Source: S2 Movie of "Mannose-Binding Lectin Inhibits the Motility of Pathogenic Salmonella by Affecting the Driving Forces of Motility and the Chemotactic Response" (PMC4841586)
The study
Mannose-binding lectin (MBL) is a serum protein of innate immunity that binds mannose-rich sugars on microbes. The authors add it to Salmonella enterica serovar Typhimurium, which swims with several rotating flagella, and examine swimming, flagellar rotation, cell energetics and chemotaxis.

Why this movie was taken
It is the MBL-treated example in the swimming assay; companion movies show cells in motility buffer alone and cells with an anti-LPS antibody. Cells here received 20 µg/ml MBL (the physiological level is about 2.5 µg/ml). The strain is not named in the caption, probably the wild-type st1wt. Single panel, dark-field microscopy with a 40× objective, in a flow chamber between coverslip and slide; no fluorescent marker, cells appear bright on black. The methods give recording at 30 frames per second; the file has 150 frames. No clock or scale bar; the time since MBL addition is not given for this clip.

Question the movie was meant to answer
In the presence of MBL, which cells swim and which do not, and are the cells separate or clumped?

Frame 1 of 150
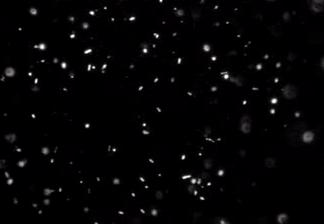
Salmonella Typhimurium swims by turning several helical flagella, each driven at its base by a rotary motor that runs on protons flowing into the cell. In other work on this species and E. coli, counterclockwise rotation gathers the filaments into a bundle that pushes the rod forward, and a clockwise switch loosens the bundle so the cell tumbles into a new heading. MBL is a multi-headed serum lectin whose several sugar-binding heads could coat the surface sugars of one cell or bridge two cells together. Here it is already present at about eight times its physiological level, so the movie asks whether treated cells still swim, and whether any loss of swimming comes with clumping.

Most bacteria are separate: short rods lie in the focal plane, while rounder spots are probably cells seen end-on or slightly out of focus, and broad discs and rings are cells well above or below it. The population is therefore suspended through the chamber depth rather than gathered in large aggregates. A few cells sit close together or touch, but overlap in depth could produce that too. The filaments are not resolved, and one frame cannot separate swimmers from drifting cells, so motility remains open.

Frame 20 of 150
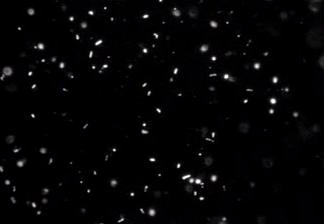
The treated population is dispersed, and a minority of its cells swims while the rest are held or carried. Over about 0.5 s (if the file keeps its 30 frames per second), many in-focus cells stay in place, and several out-of-focus cells shift slightly leftward together, as slow flow would carry them. Other cells travel about two body lengths in different directions, which flow cannot explain: two rods in the upper left half move up along their long axes at roughly four body lengths per second, so they probably have working flagellar bundles. Swimmers in the companion buffer movie are no faster, so this pace gives no sign that MBL slows them.

In the column of cells at right, one cell travels down about two body lengths until its image merges with a neighbour that barely moves. It is probably a swimmer arriving, though overlap in depth could mimic contact. Near the right edge a broad, defocused cell dims almost to nothing within about 0.1 s without shrinking, more like a tilting rod than a cell leaving the focal depth. Most non-swimming cells are single, so their immobility does not require clumping.

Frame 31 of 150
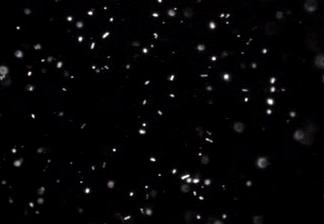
The population now sorts into three behaviours. Over about 0.4 s, several in-focus cells, such as the bright one right of centre, do not shift while defocused neighbours drift leftward together. Those fixed cells are probably stuck to or resting near the glass, where flow is weak, so their stillness alone does not prove dead motors. The drifting cells are simply carried.

A minority still swims: two rods at upper left advance upward, one near the top centre moves rightward against the drift, and a pair near the centre heads down or left. The upper-left rods each cover about one and a half body lengths, so their flagella probably push at full strength: cells in the companion buffer movie swim no faster.

In the column at right, the lengthened image left by the arriving swimmer resolves into two spots, far too fast for division. The swimmer comes out below its neighbour and keeps its downward course, which argues against a firm MBL bridge in that pair. The row of cells at lower centre stays close, so a small clump there remains possible.

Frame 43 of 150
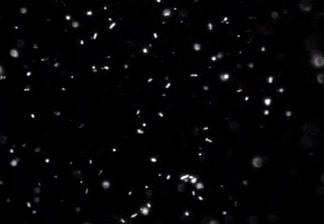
A few treated cells keep swimming while most are held or carried. Over about 0.4 s, the two upper-left rods continue along their long axes for roughly one and a half body lengths each, a sustained heading that suggests their flagella still form a working bundle. Another rod near the bottom advances rightward against the leftward drift, so flow cannot explain it. The slim rod right of centre keeps both position and angle, which fits attachment to the glass.

In the lower-centre row, the elongated rod stays fixed while neighbours drift closer to it, so that row is not one rigid clump; some contacts remain possible. In the column at right, the downward swimmer crosses the gap to the next, brighter cell until their images merge, and whether it touches or only overlaps is open. At upper right, two small cells that were still apart, one heading down and the other left, converge until their images meet. Flow alone would not bring them together from these directions, so at least one is probably swimming. Most non-swimmers still stand alone, so clumping does not explain their immobility.

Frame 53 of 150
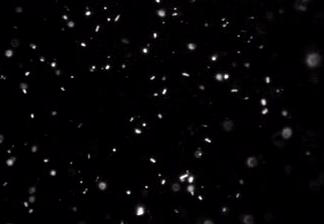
The treated population keeps its mixture of held, carried and swimming cells, and several apparent contacts now prove brief. Just right of centre, one doublet separates as a defocused cell drifts left while its in-focus partner stays, so those two were probably overlapping at different depths, not bridged by MBL. In the column at right, the downward swimmer emerges below the bright cell and continues until its image joins the next one, so that merger was only a passing. The upper-right pair parts too: one of its cells carries on downward past a small fixed cell.

In the lower-centre row, the elongated rod is still fixed while neighbours slide past, as expected for one stuck cell rather than a firm aggregate. The two upper-left rods advance another body length or so in about 0.3 s, so their motors probably still drive a working bundle. The rod near the bottom keeps moving rightward until it meets a bright drifting cell; adhesion or overlap remains possible there.

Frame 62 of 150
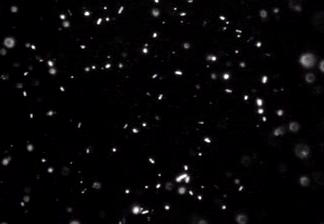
Propulsion persists in a few treated cells, and contacts between swimmers and other cells again prove temporary. The rod near the bottom that met a bright drifting cell comes out on its far side still heading right while that cell drifts left. They were passing or only touching, so MBL did not hold this pair. In the column at right, the downward swimmer likewise separates from the next cell and continues below it, its third neighbour passed. The two upper-left rods keep their upward courses, probably under steady flagellar thrust.

Below the middle, a slim rod swings through roughly half a right angle or more and back within about 0.2 s. That is fast for Brownian rotation alone, and the rod also advances more than half a body length up and left, across the drift. So it probably swims while wobbling strongly, at about half the pace of the straight swimmers, as a bundle pushing off the body axis might make it do.

In the lower-centre group, a small cell moves up and away while the right-hand neighbour's image joins the fixed rod. That pair is still a candidate contact, but most slow cells remain single.

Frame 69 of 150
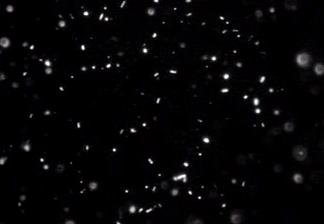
The same mix of carried, held and swimming cells persists, and one candidate clump gains support. Over about 0.2 s, the lower-centre elongated rod and its right-hand neighbour shift left together while the rod turns slightly. This corrects my view that the rod was stuck. The two could be adhering, perhaps through MBL, though shared drift with overlap in depth still fits. The upper two bright cells in the right-hand column also drift left together, but flow alone could do that.

Other contacts break. The small cell above the lower-centre pair keeps moving away upward, across the drift, and brightens and dims as it goes, so it is probably a swimmer whose body wobbles. A doublet in the upper right half separates as its defocused member drifts left from a stationary, in-focus partner.

The two upper-left rods and the rightward rod near the bottom hold their courses against the drift, so their motors probably still drive thrust. Most non-propelled cells remain single, so clumping can explain only a few of them.

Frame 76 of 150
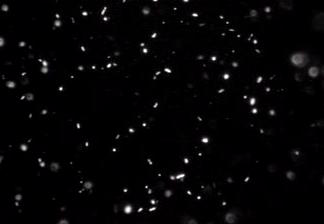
Flagellar thrust persists in a minority of treated cells, while the candidate clump at lower centre loosens. Over about 0.2 s, the long image there resolves into a small cell on the left and an oblique rod, with a gap between them. This weakens my earlier reading of shared movement as adhesion: passing cells fit better, although a flexible MBL link could also allow it.

The swimmers head different ways. Of the two upper-left rods, one keeps advancing along its axis and the other is leaving the field. A rod near the top centre goes right, another at lower right goes up and right, and a slim rod near the centre goes down and left. The first four move across or against the leftward drift, so flow cannot be carrying them; their motors probably still run, and each covers close to a body length in this time.

The upper two cells of the right-hand column drift left with their spacing unchanged, so they remain a possible linked pair. Most non-swimming cells are separate.

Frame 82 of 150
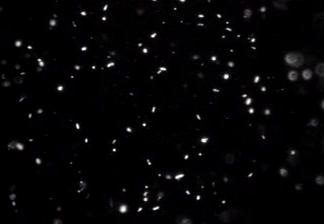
Differential drift now separates the lower-centre candidate clump: over about 0.2 s the small, increasingly defocused cell moves left with the flow while the oblique rod barely shifts, so the gap widens. A firm MBL bridge between them is now unlikely. In the right-hand column, the upper two bright cells drift left much as an unattached neighbour does, so flow alone explains their shared motion. They close on a small cell that stays nearly in place.

Flagellar thrust probably still moves a minority. The rods near the top centre and near the bottom gain ground rightward against the drift, the lower-right rod continues up and right, and the remaining upper-left rod advances along its axis. A rod right of centre instead turns smoothly while being carried left, which flow or weak, poorly bundled flagella could cause.

Two rods just above the middle approach from opposite sides until their images meet, which could be contact or overlap in depth. Most weak or non-swimming cells remain single.

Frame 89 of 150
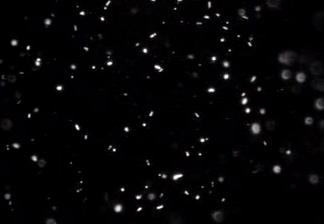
Flagellar thrust probably still drives a few treated cells. Over about 0.2 s, the small cell below the right-hand column keeps descending, slightly against the leftward drift. Its brightness falls and recovers as it goes, which fits a body wobbling or rolling against its rotating flagella, though dark-field scatter also changes with tilt. The rod near the bottom still advances rightward, another near the top moves the same way, and the lower-right rod continues up and right as it blurs, probably leaving the focal plane.

A broad, defocused cell below the column brightens sharply while drifting left at similar size. Reorientation is more likely than a large change in depth, and flow could turn it without active motors.

The two rods above the middle still overlap, but their relative positions change, so they are sliding past or pivoting, not rigidly joined. The lower-centre gap widens further, while a doublet right of centre resolves into two spots. Clumping still explains few of the weak or non-swimming cells.

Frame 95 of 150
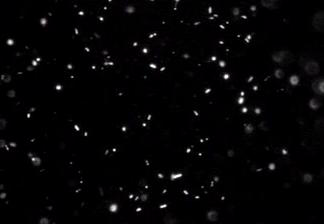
A contact between treated cells again proves reversible. The two rods above the middle, overlapping since about frame 82, now separate by about a body length, one going left and the other right. They slid past or only touched, so MBL formed no lasting bridge there. At lower left, a defocused cell drifts onto the image of a nearly stationary one, showing how flow makes apparent contacts.

Flagellar thrust probably persists in a few cells: the bottom rod still gains ground rightward, and a slim rod near the centre advances down and left along its axis. The lower-right rod advances about a body length right and slightly up, against the drift, alternately fading and returning, as a body wobbling against active flagella might.

The broad cell below the column fades over about 0.15 s without much change in size, reversing its earlier brightening; rotation remains likelier than a large depth change, and flow could cause it. The small descending cell flickers, then is lost. Most slow cells remain single.

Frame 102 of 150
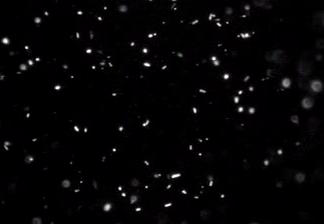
Flow shears the treated cells past one another, so contacts keep forming and breaking. At upper left, a close doublet and the defocused cell beside it spread apart over about 0.2 s: the sharpest cell barely shifts, while the other two drift left by increasing amounts. Cells at different depths probably feel different flow, and no MBL bridge holds these together. Just above the right-hand column, the same process brings a drifting cell against a stationary one.

Flagellar thrust probably persists in a few. The bottom rod still gains ground rightward, a rod above it climbs up and right, and one near the top advances downward across the drift into neighbouring cells. A slim rod near the centre runs down and left until it meets a small fixed cell; whether they adhere is still open.

A cell beside the column dims for about 0.1 s and then recovers, suggesting wobble or rolling without proving active motors. The lower-right rod reaches a bright drifting cell and is lost, perhaps behind it or out of focus.

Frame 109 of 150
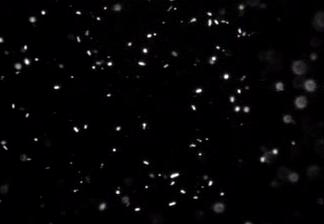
Treated cells keep reorienting as they drift. A defocused cell just above the right-hand pair of spots fades and returns within about 0.15 s, and near the lower edge another broad disc appears within two frames at full size. Both are too abrupt for a change of depth, so the rods are probably turning and scattering light differently. Flow could roll them, but wobble from running motors would look similar.

Swimmers separate from their contacts. The rod near the top that ran down into neighbouring cells emerges below them, so MBL did not hold it there. The row at upper right also opens from one bright bar into several small cells. Near the centre, the rod that met a small fixed cell runs across it without losing pace: their joined image swings to nearly vertical only because the rod's leading end now shows below the small cell. It is probably sliding past rather than adhering.

The bottom rod and the one above it still gain ground rightward against the drift, so flagellar thrust probably persists. Most slow cells stay single.

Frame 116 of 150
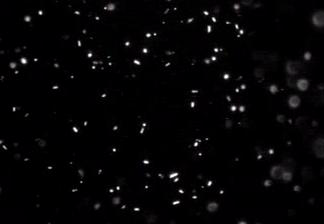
Another swimmer clears its contact: near the centre, the slim rod emerges below and to the left of the small fixed cell it had met, keeping its earlier heading and speed. It crossed that cell without stopping, so no MBL link held it, although the two are still close.

A minority probably still has flagellar thrust. Over about 0.2 s, one rod in the upper-right row descends about a body length across the drift, the bottom rod gains ground rightward, and the rod above it climbs up and right toward the large bright rod, where contact cannot be told from overlap.

Elsewhere, flow pulls neighbours apart. In a doublet above the right-hand column, the softer cell drifts left from an almost stationary partner, and another doublet opens at lower left. The two bright cells in that column both drift left, the right one slightly faster, so their gap narrows a little, as separate carried cells at different depths would do. Most slow cells remain single, so clumping still explains few of them.

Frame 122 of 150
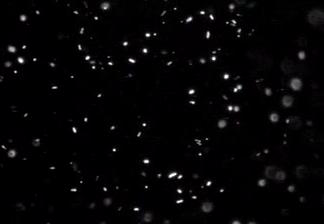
Separation is complete in the central pair: over about 0.2 s the slim rod moves farther down and left while the small cell holds position, making even a short MBL link unlikely. The rod that reached the large bright rod now lies off its far end, so it probably swam past. Two rods descend across the leftward drift, one in the upper-right group by about a body length and one at upper left by somewhat less, and the bottom rod still gains ground rightward; flagellar thrust probably drives all three.

The two bright cells in the right-hand column keep closing their spacing as the right one drifts faster, which again favours separate carried cells. Just above them, drift brings a softer cell against a nearly stationary one.

Several defocused cells brighten while others fade, at similar size, so they are probably rolling in the flow or wobbling on running motors. Most slow cells remain single.

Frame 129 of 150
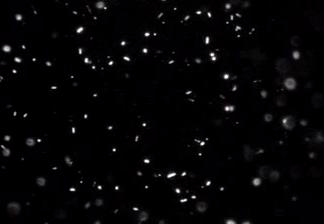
Treated cells probably keep rolling or wobbling as they drift. Over about 0.2 s the broad cell below the right-hand column fades almost completely, and another at far right also dims, while a neighbouring disc brightens abruptly and stays bright. Their sizes change little, so altered scattering from tilted rods explains this better than depth change, but flow could tilt them without active motors.

Flagellar thrust probably persists in a few cells: the bottom rod gains ground rightward, the rod past the large bright cell moves farther up and right, and one upper-right rod and one at upper left keep descending across the drift. The slim central rod moves still farther from the small cell, which stays put, so the pair is separate.

The two bright cells of the right-hand column now touch in projection because the right one drifts faster. Overlap at different depths explains this without MBL bridging, although adhesion after contact remains possible. Most slow cells are still single.

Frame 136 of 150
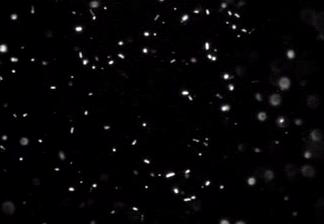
Flagellar thrust probably still moves a few treated cells, while flow brings others into apparent contact. Over about 0.2 s, the upright rod above the right-hand column descends about a body length along its axis without drifting left. In the upper-right group, a rod leaves its neighbour and heads right and down against the drift, so MBL did not hold that pair. The slim central rod continues down and left, and the bottom rod advances rightward until it touches a small cell; adhesion there is untested.

The two bright cells of the right-hand column now nearly coincide, as expected if the faster one is passing at another depth, though adhesion is not excluded. The doublet above them opens and pivots as its upper member drifts left.

Right of centre, a cell dims, recovers and dims again while advancing about half a body length rightward against the drift. It is the small cell that left the lower-centre group at about 1.8 s, and it has followed one smooth arc since, so its flicker is probably body wobble on running motors during slow swimming, not a roll in flow.

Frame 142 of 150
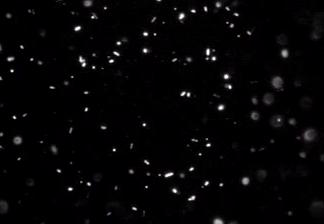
Flagellar thrust probably persists in a few treated cells. Over about 0.2 s, the upright rod above the right-hand column descends almost a body length, and the upper-right rod continues right and down against the drift. At lower centre, the rod that had passed the large bright rod keeps climbing up and right while the softer cell that overlapped it drifts left, so MBL did not hold that pair. The bottom rod keeps moving right until its image merges with the small cell it had reached, and at upper left the descending rod also runs into another cell; adhesion remains possible in both.

The two bright cells of the right-hand column now form one image that drifts left, which fits either passing at different depths or adhesion. Just above, a doublet opens as its softer member drifts away.

The flickering cell right of centre brightens, dims and brightens again while still moving right against the drift, by close to half a body length. Regular flicker during steady travel strengthens the case for a body wobbling on running motors, at about half the pace of straight swimmers. Most slow cells remain single.

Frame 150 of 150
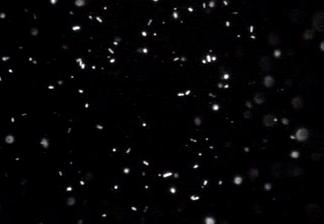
Flagellar thrust probably still moves a minority of treated cells at the end of the clip, and most contacts keep resolving into separate cells. Over about 0.3 s, the upright rod above the right-hand column descends about a body length to lie between two neighbours. The upper-right rod continues right and down, clearing another rod it had overlapped. At upper left, a touching group opens as a rod heads right against the drift. The bottom rod's image stays joined to the small cell, but its leading end now shows on the far side, so it is probably sliding past.

One contact does hold. The descending rod at upper left makes almost no further headway against the cell it reached and only pivots there. It could be adhering, perhaps through MBL, or simply blocked.

The flickering cell right of centre keeps its rhythm and moves right and down against the drift, so it is a wobbling swimmer rather than a passively tumbling cell.

Across the roughly 5 s clip, most cells are separate and either held or carried, so clumping cannot account for most of the poor motility. The swimmers keep pace with those in buffer, so any MBL effect would lie in how many cells swim.

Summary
Salmonella swims when proton-driven motors turn its helical flagella; in other work the filaments bundle to push the rod, and motor reversals make it tumble (PMC6126814). MBL has several sugar-binding heads, so it could coat single cells or bridge neighbours. The movie starts with MBL already present and shows about 5 s (at 30 frames per second) of a fairly steady state, not the onset of an effect.

Throughout, some cells hold position, probably on or near the glass, while many drift leftward at different rates, as flow at different depths would carry them. Roughly one in six tracked in-focus cells clearly swims along or across the drift, on gently curved paths at typically three to four body lengths per second: two upper-left rods from the start to about 2.5 s, a central rod that covers some 17 body lengths over the whole clip, and a bottom rod rightward from about 0.6 s to the end. Contacts form and mostly dissolve, including the lower-centre group (2.5-3 s) and a central pair (3.3-4.1 s). At 5 s most cells are still separate.

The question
Most treated cells are held or carried, and a minority swims. Those swimmers are not slow by the companion buffer movie, where median speed in body lengths is about the same; what differs is the share, about 17% of tracked in-focus cells here against about 28% in buffer. Most cells, moving or not, are single: frames 1, 62 and 150 show no large aggregates, unlike the anti-LPS movie, where big clumps are obvious and no tracked cell swims. Suspected pairs separate (frames 62, 76-82, 95 and 116), and one swimmer at right passes three neighbours in turn. A few late contacts remain unresolved. Clumping therefore cannot explain most of the non-swimming. Whether MBL causes it cannot be settled from these clips: there is no pre-treatment interval, flow is stronger here than in the buffer clip, swimmers heading with the drift are missed by this count, and each condition is one field.

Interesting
1. The small cell that leaves the lower-centre group at about 1.7 s flickers about seven times a second while swimming one smooth arc to the end, at about two body lengths per second, roughly half the usual pace. A slim rod right of centre also swings widely as it advances. Their bundles may push off the body axis, which in other work costs speed (PMC6126814). Wobble is well supported for the first cell; a role for MBL is a guess, and 30 frames per second could alias the rhythm. High-speed imaging of labelled flagella with and without MBL would test it.

2. Cells in the same dose behave in an almost all-or-none way: some swim at buffer pace while neighbours do not propel themselves at all. MBL binding could vary with surface sugars, or some cells may have lacked active flagella beforehand, as many in buffer also do. Tracking cells carrying fluorescent MBL and a flagellin label, before and after addition, would separate these.

3. At upper left, a descending rod stops on reaching another cell at about 4.7-4.8 s and only pivots until the end, the best candidate for adhesion here. It lasts about 0.3 s, so blocking is as likely. Longer recordings with and without free mannose would tell them apart.

